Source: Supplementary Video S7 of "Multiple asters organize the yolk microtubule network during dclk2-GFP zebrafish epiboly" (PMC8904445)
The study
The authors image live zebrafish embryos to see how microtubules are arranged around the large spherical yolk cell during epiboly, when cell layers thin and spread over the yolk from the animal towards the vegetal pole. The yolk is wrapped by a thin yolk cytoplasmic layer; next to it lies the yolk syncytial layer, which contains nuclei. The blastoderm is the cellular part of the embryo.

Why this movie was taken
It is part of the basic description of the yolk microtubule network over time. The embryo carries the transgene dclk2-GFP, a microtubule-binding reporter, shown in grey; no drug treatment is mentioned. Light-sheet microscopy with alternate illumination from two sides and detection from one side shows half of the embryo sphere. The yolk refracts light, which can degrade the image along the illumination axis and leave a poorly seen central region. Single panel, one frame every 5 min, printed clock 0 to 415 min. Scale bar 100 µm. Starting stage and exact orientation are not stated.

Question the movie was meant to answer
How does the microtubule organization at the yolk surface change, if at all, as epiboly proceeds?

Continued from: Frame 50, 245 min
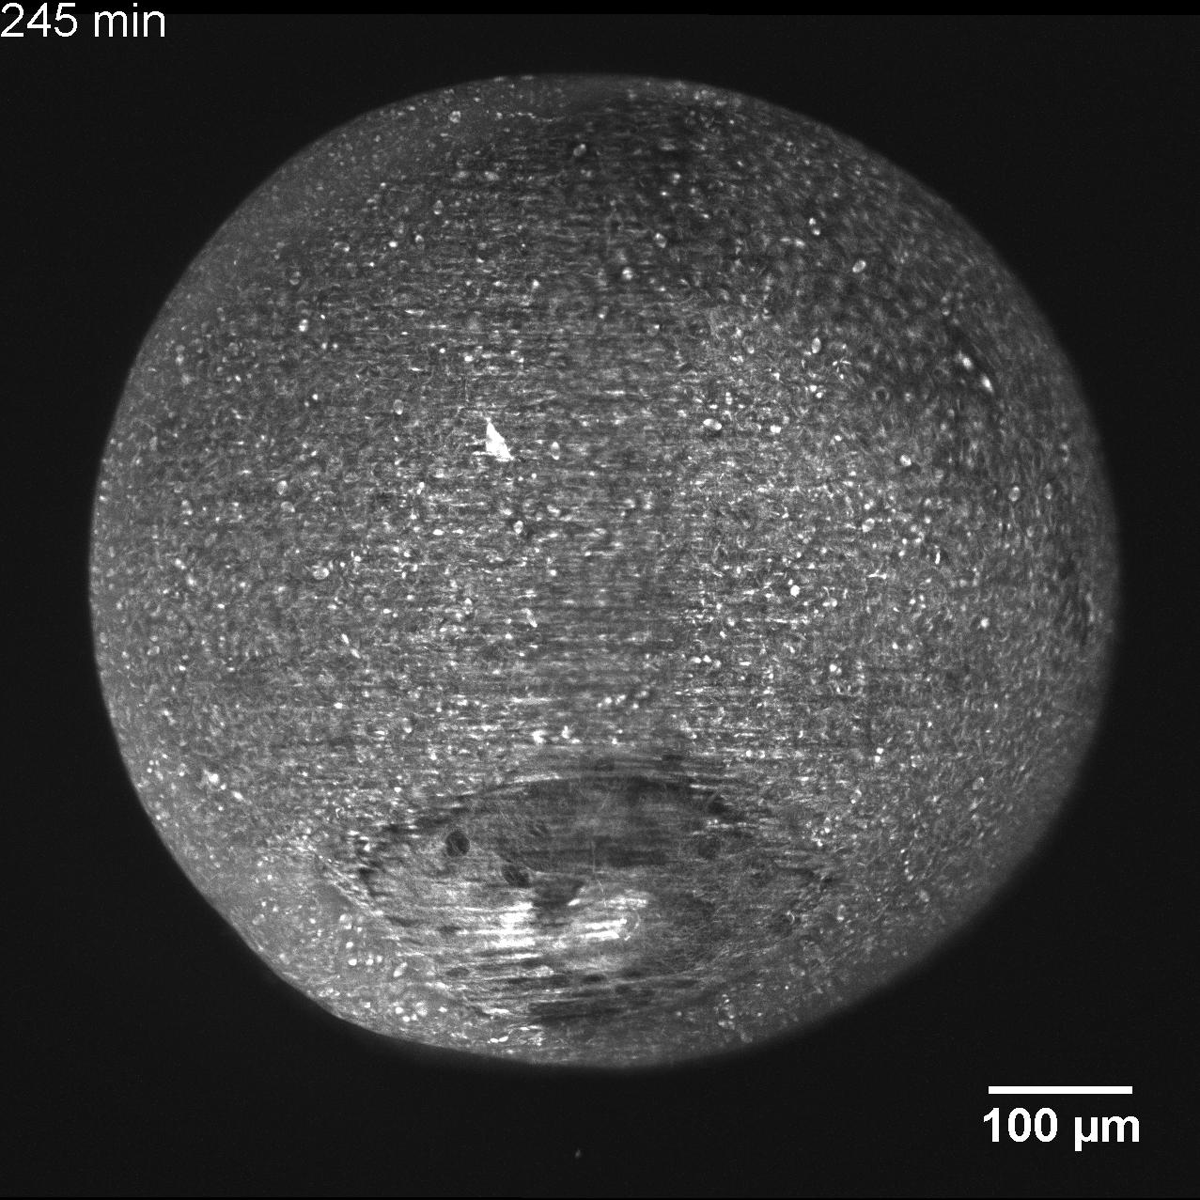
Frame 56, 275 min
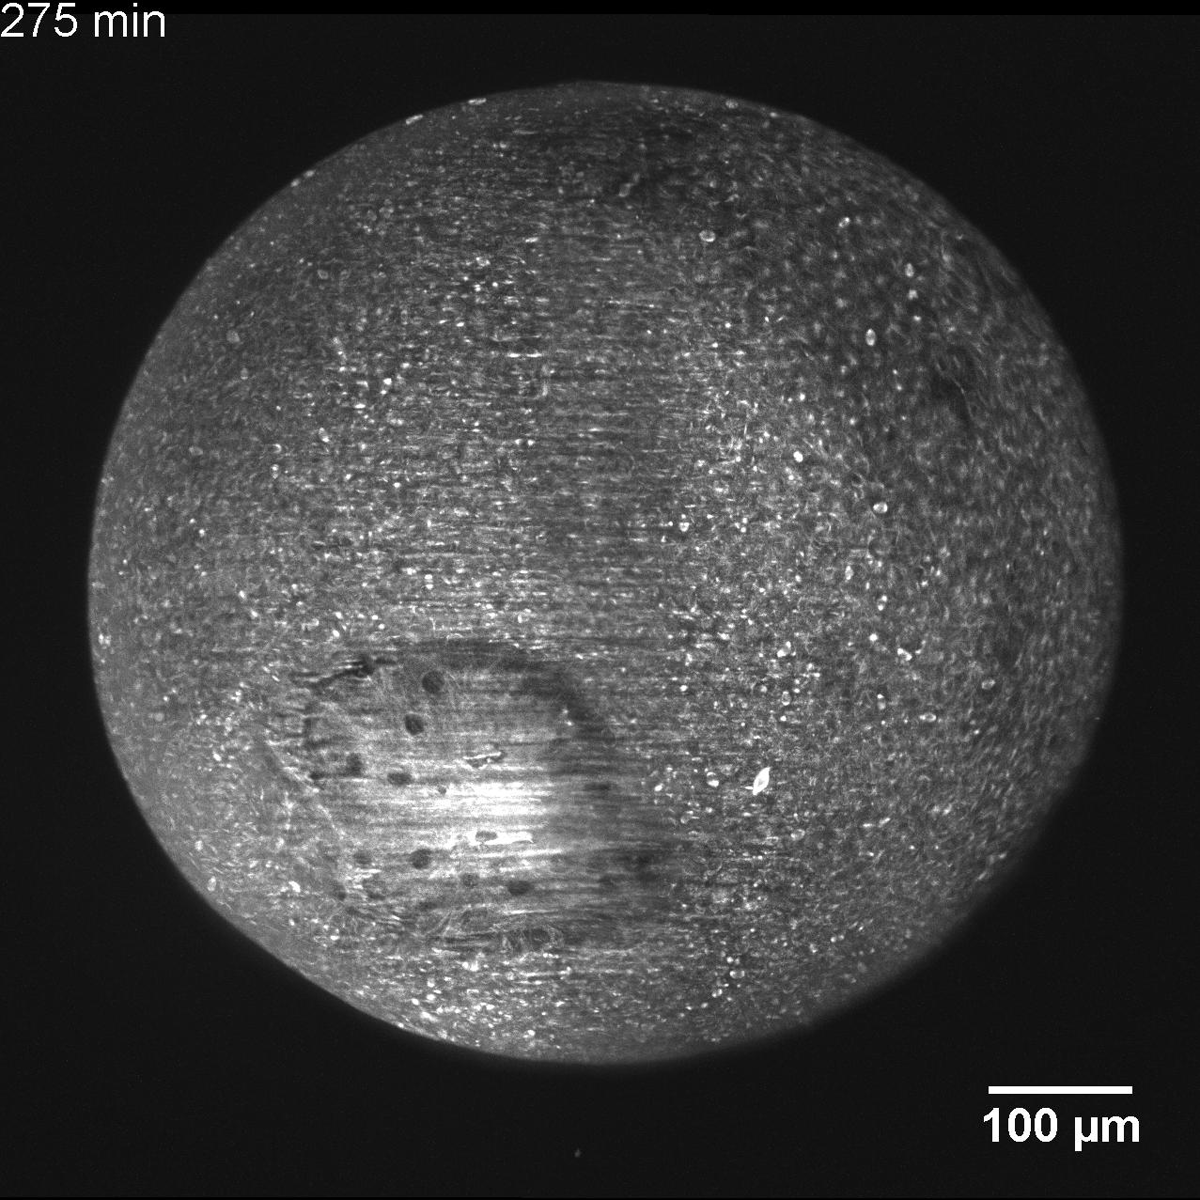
The yolk syncytial layer (YSL) closes over the last yolk surface in view, and the blastoderm ring begins to constrict around it. The remaining filament-poor gap is bridged by reporter-rich cytoplasm by 250–255 min, probably as opposing YSL fronts meet. No aster reforms. The exposed disc instead holds scattered nuclei in diffuse signal, with fine filaments splaying beside two of them by 275 min, so some microtubules persist or regrow in the YSL. Side-illumination streaks could hide others in the bright centre.

The opening's width falls from roughly 330 to 250 µm, although it looks taller and rounder because the embryo rolls, most abruptly between 270 and 275 min. The margin's shift toward the animal side is therefore not retreat. Contraction of the actomyosin ring known from other studies (PMC12912265) may drive this narrowing, but actin is unlabelled here.

About a dozen YSL nuclei are exposed once the opening turns toward the viewer.

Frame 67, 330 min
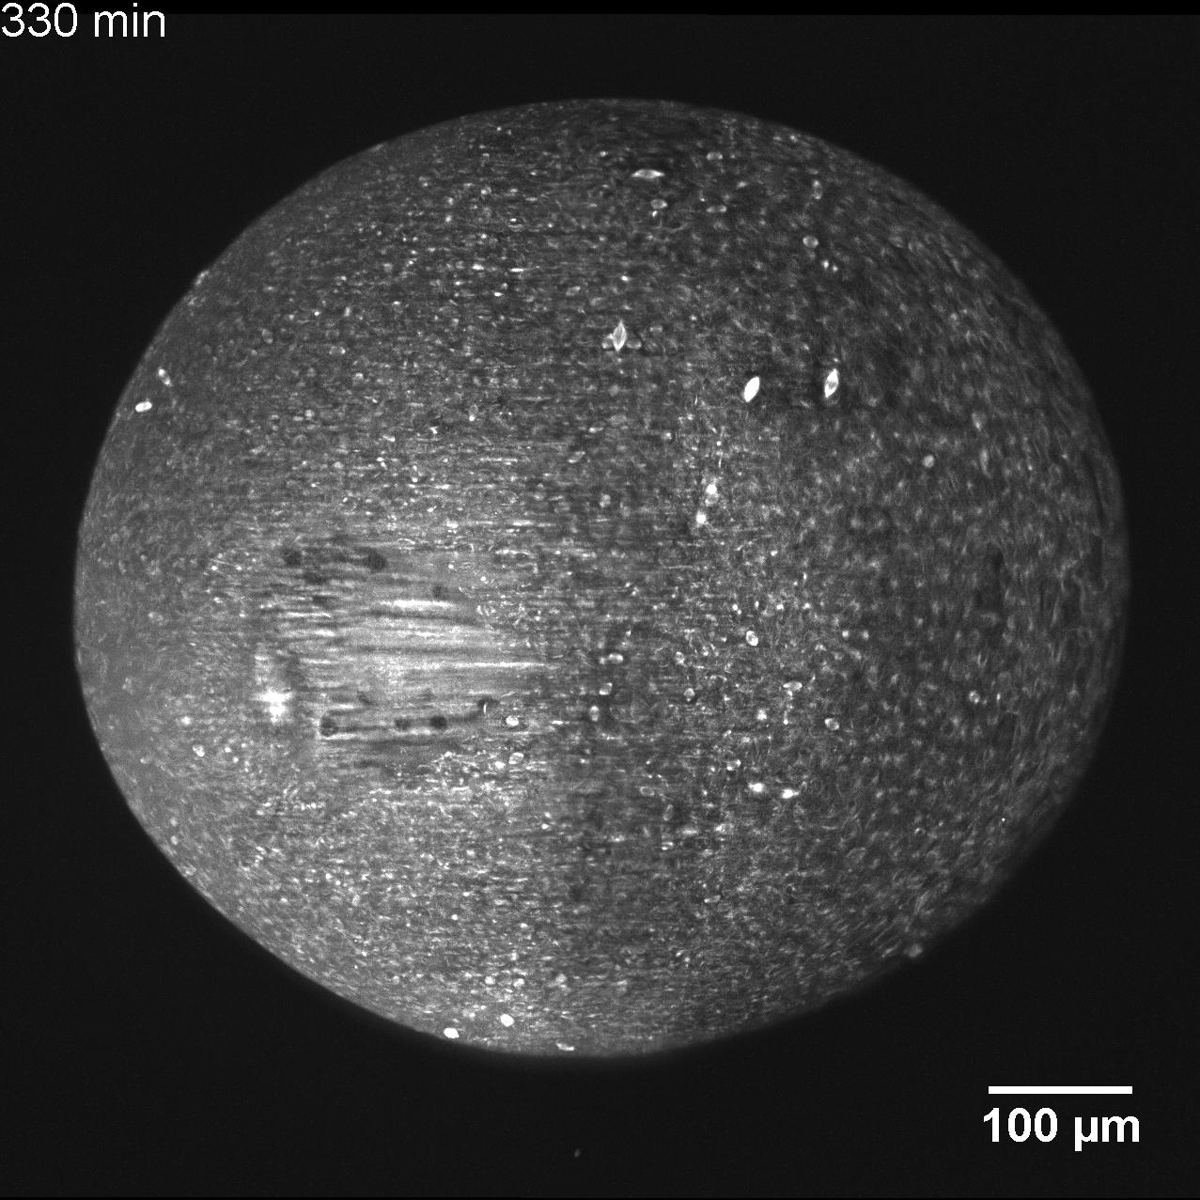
The blastoderm is closing over the last exposed yolk syncytial layer (YSL), the late-epiboly purse-string stage. The opening shrinks from about 210 µm across at 285 min to roughly 150 µm at 330 min, losing about half its area at a fairly steady rate, while the whole embryo keeps rolling. Its margins converge from opposite sides, so this is real narrowing rather than foreshortening.

The YSL nuclei on either side draw closer together, and about half disappear from view, probably as blastoderm covers them. No aster or parallel array returns: the straight streaks follow the illumination direction and should not be read as microtubules.

From about 295 min an oval, reporter-rich structure some 50 µm long emerges at one side of the margin, then becomes compact and bright. It could be the dorsal forerunner cell cluster or locally concentrated YSL microtubules; this reporter can't decide.

Blastoderm cells keep dividing: spindles appear, including one at the margin near 300 min, and one present at 320 min has become two lobes by 330 min.

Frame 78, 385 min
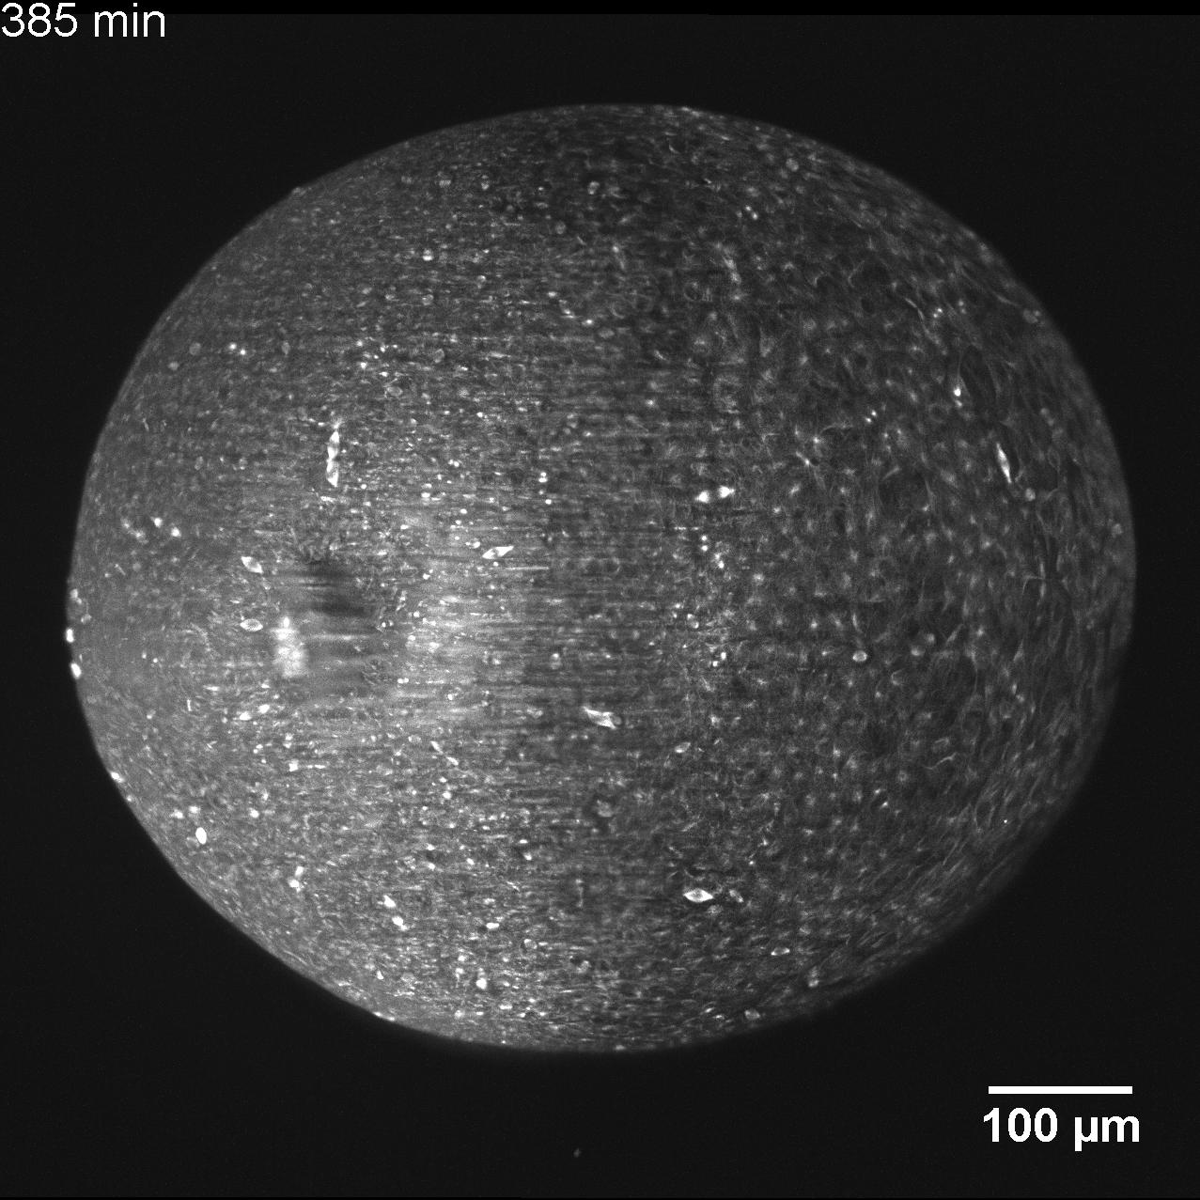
The blastoderm nearly seals the embryo, leaving only a small vegetal plug of yolk and yolk syncytial layer (YSL) exposed. The opening narrows from roughly 150 µm across to 80–100 µm. Most of the closure comes from the margin opposite the bright structure, although residual rolling makes each side's share uncertain.

The YSL nuclei crowd toward the shrinking edges and drop out of view, with one still distinct at 365–375 min and none by 385 min; blastoderm has probably covered them. A dark patch develops where several had gathered from about 340 min. It may be clustered nuclei, reporter-poor cytoplasm or a shadowed depression. No yolk aster or parallel array returns.

The bright structure stays attached to the margin as it closes. Forerunner cells are known to keep this position, but YSL microtubules remain possible.

Blastoderm cells keep dividing, with a spindle at 375 min separating into two lobes by 385 min. Far from the opening, cells now show clearer foci and long curved filaments, probably interphase arrays in flattened cells, though better focus could contribute.

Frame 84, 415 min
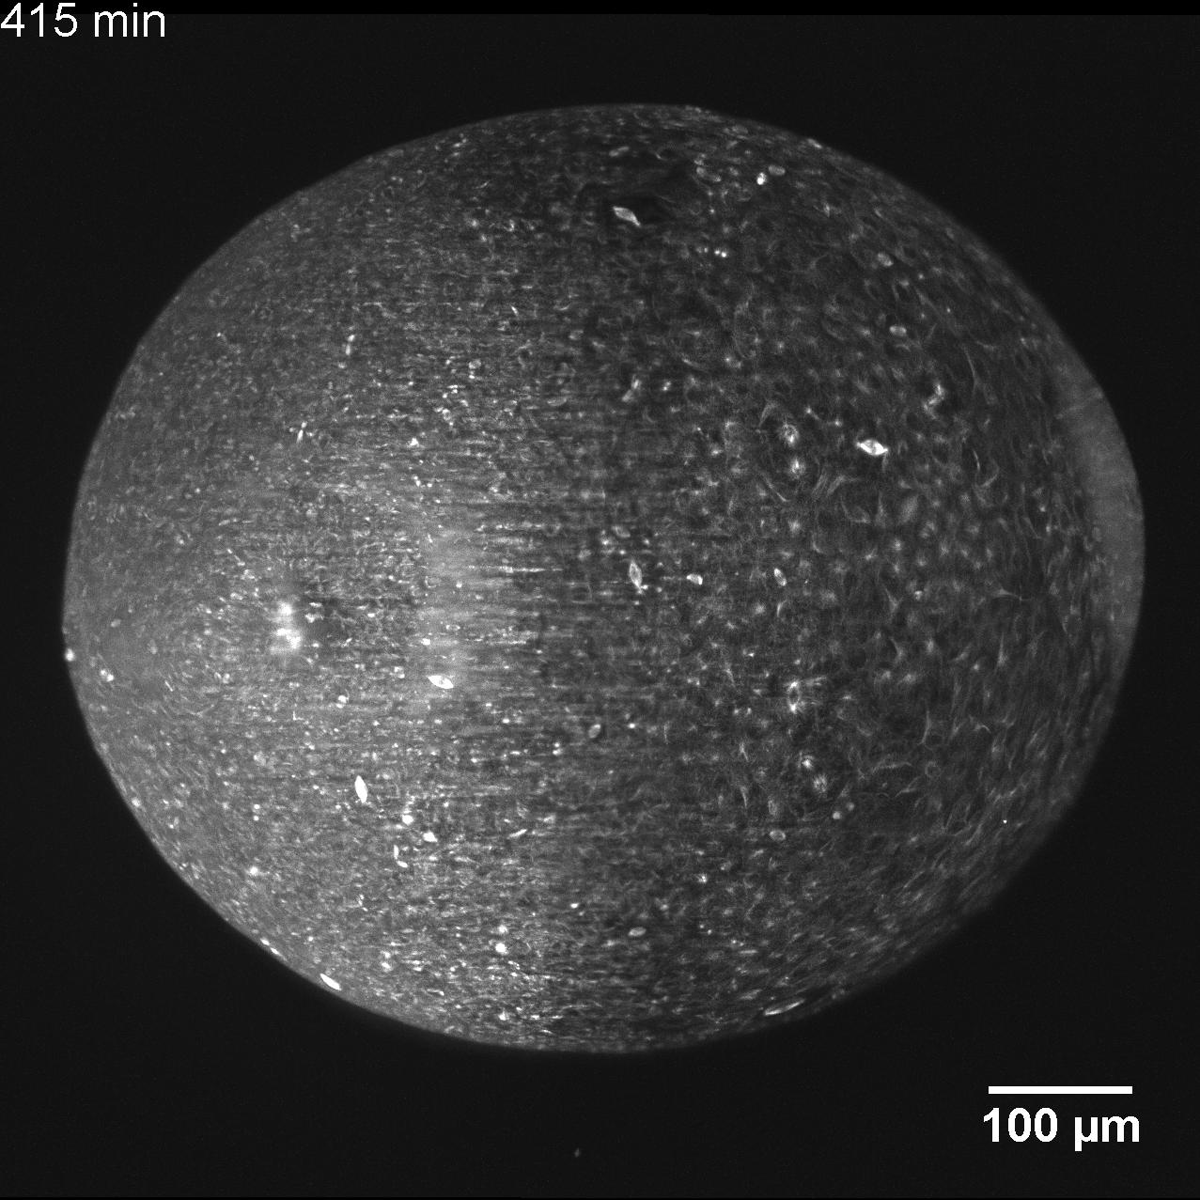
The blastoderm all but completes epiboly, closing the vegetal plug over the last yolk and yolk syncytial layer (YSL). The opening shrinks from 80–100 µm to a shadowed notch about 30–40 µm across, mostly as the opposite margin advances toward the bright structure. A remaining pinhole or a dimple over sealed tissue would look the same. The bright structure also compacts into a few foci at the closure point. That position suits forerunner cells, but YSL microtubules pulled together there remain possible.

No yolk array reappears. The visible asters were gone by 245 min, so late closure proceeds without them, although blastoderm could hide deeper YSL microtubules.

Blastoderm cells still divide: two spindles at 405 min elongate by 410 and are paired daughter foci by 415 min.

From about 400 min, a smooth, filament-poor crescent appears at the rim far from the plug, bordered by cells with aligned filaments. It could be tissue rotating into view, lifted surface layer or exposed yolk; the frames can't decide.

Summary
The zebrafish blastoderm spreads over one large yolk cell, with the nucleated yolk syncytial layer (YSL) ahead of it. At 0 min the bare yolk surface carries several microtubule asters, some hollow-centred, as reported by dclk2-GFP. From 50 to 205 min the YSL advances and the asters give way one after another: each loses its focus, opens into a one-sided fan or comb, then disappears. The most vegetal aster keeps its ring and corona until about 220–225 min and has lost its radial layout by 245 min. The YSL covers the last visible yolk by 250–255 min, leaving diffuse reporter and a few filaments near nuclei. The blastoderm then closes over the YSL, narrowing the opening from roughly 330 µm to a 30–40 µm notch by 415 min. Meanwhile blastoderm cells keep dividing. Actomyosin contraction, known from other studies (PMC12912265), probably helps closure, but actin is unlabelled here. Yolk microtubule drugs delay epiboly only moderately in other work (PMC12912265); this movie does not test their role.

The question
Yes, the organization changes: multiple asters (0 min) become fewer, increasingly one-sided arrays (105–205 min), then no visible large array (245 min onward). Change starts nearest the YSL and moves vegetally. Parallel-looking filaments appear locally at 130–150 min, but derive from an aster and are transient; no lasting animal-vegetal array is seen. The movie answers the question clearly for this embryo's exposed yolk surface, but only partly overall. Aster formation precedes recording, only half of one embryo is seen, and refraction, side-illumination streaks, rolling and covering blastoderm can hide microtubules. The asters may also depend on the reporter: the study's supplement presents dclk2-GFP and DCX-GFP expression as conditions that produce them, DCX itself nucleates and stabilizes microtubules (PMC7726794), and other work describes a longitudinal yolk array (PMC12912265).

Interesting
First, about half the asters lie more than 100 µm from visible YSL nuclei at 0 min, several around a ring. In the study's close-up of aster formation, one emerges from a dense network with no nucleus in view, and in a 3D render the centre is a pit in the yolk surface. Microtubules could self-organize there, gathered by motors or bundled by the reporter. I'm confident of the layout, not the origin. Test: EB3 plus-end tracking, γ-tubulin labelling, and a low-level or non-stabilizing microtubule reporter.

Second, asters are lost in the order the YSL reaches them, while the margin keeps advancing (about 1.3 µm/min near 150 min, roughly 2 µm/min by 245 min after correcting for curvature). YSL contact may trigger disassembly or incorporation; in the study's confocal movie filaments remain among YSL nuclei after aster cores lose their shape, which favours some incorporation. The order is fairly certain, causation is not. Test: locally delay YSL spread and photoconvert aster tubulin; destroy asters locally to see whether the margin slows.

Third, foci with splayed filaments appear beside some front YSL nuclei (75–105 and 140–185 min). At least one fan predates the nucleus at its base, so gathering of existing filaments is likely there, though EB3 foci beside YSL nuclei in another movie of the study leave nucleation possible. Whether they pull nuclei is unknown; confidence is low. Test: image nuclei, dynein and EB3 together, and sever the filaments by laser.

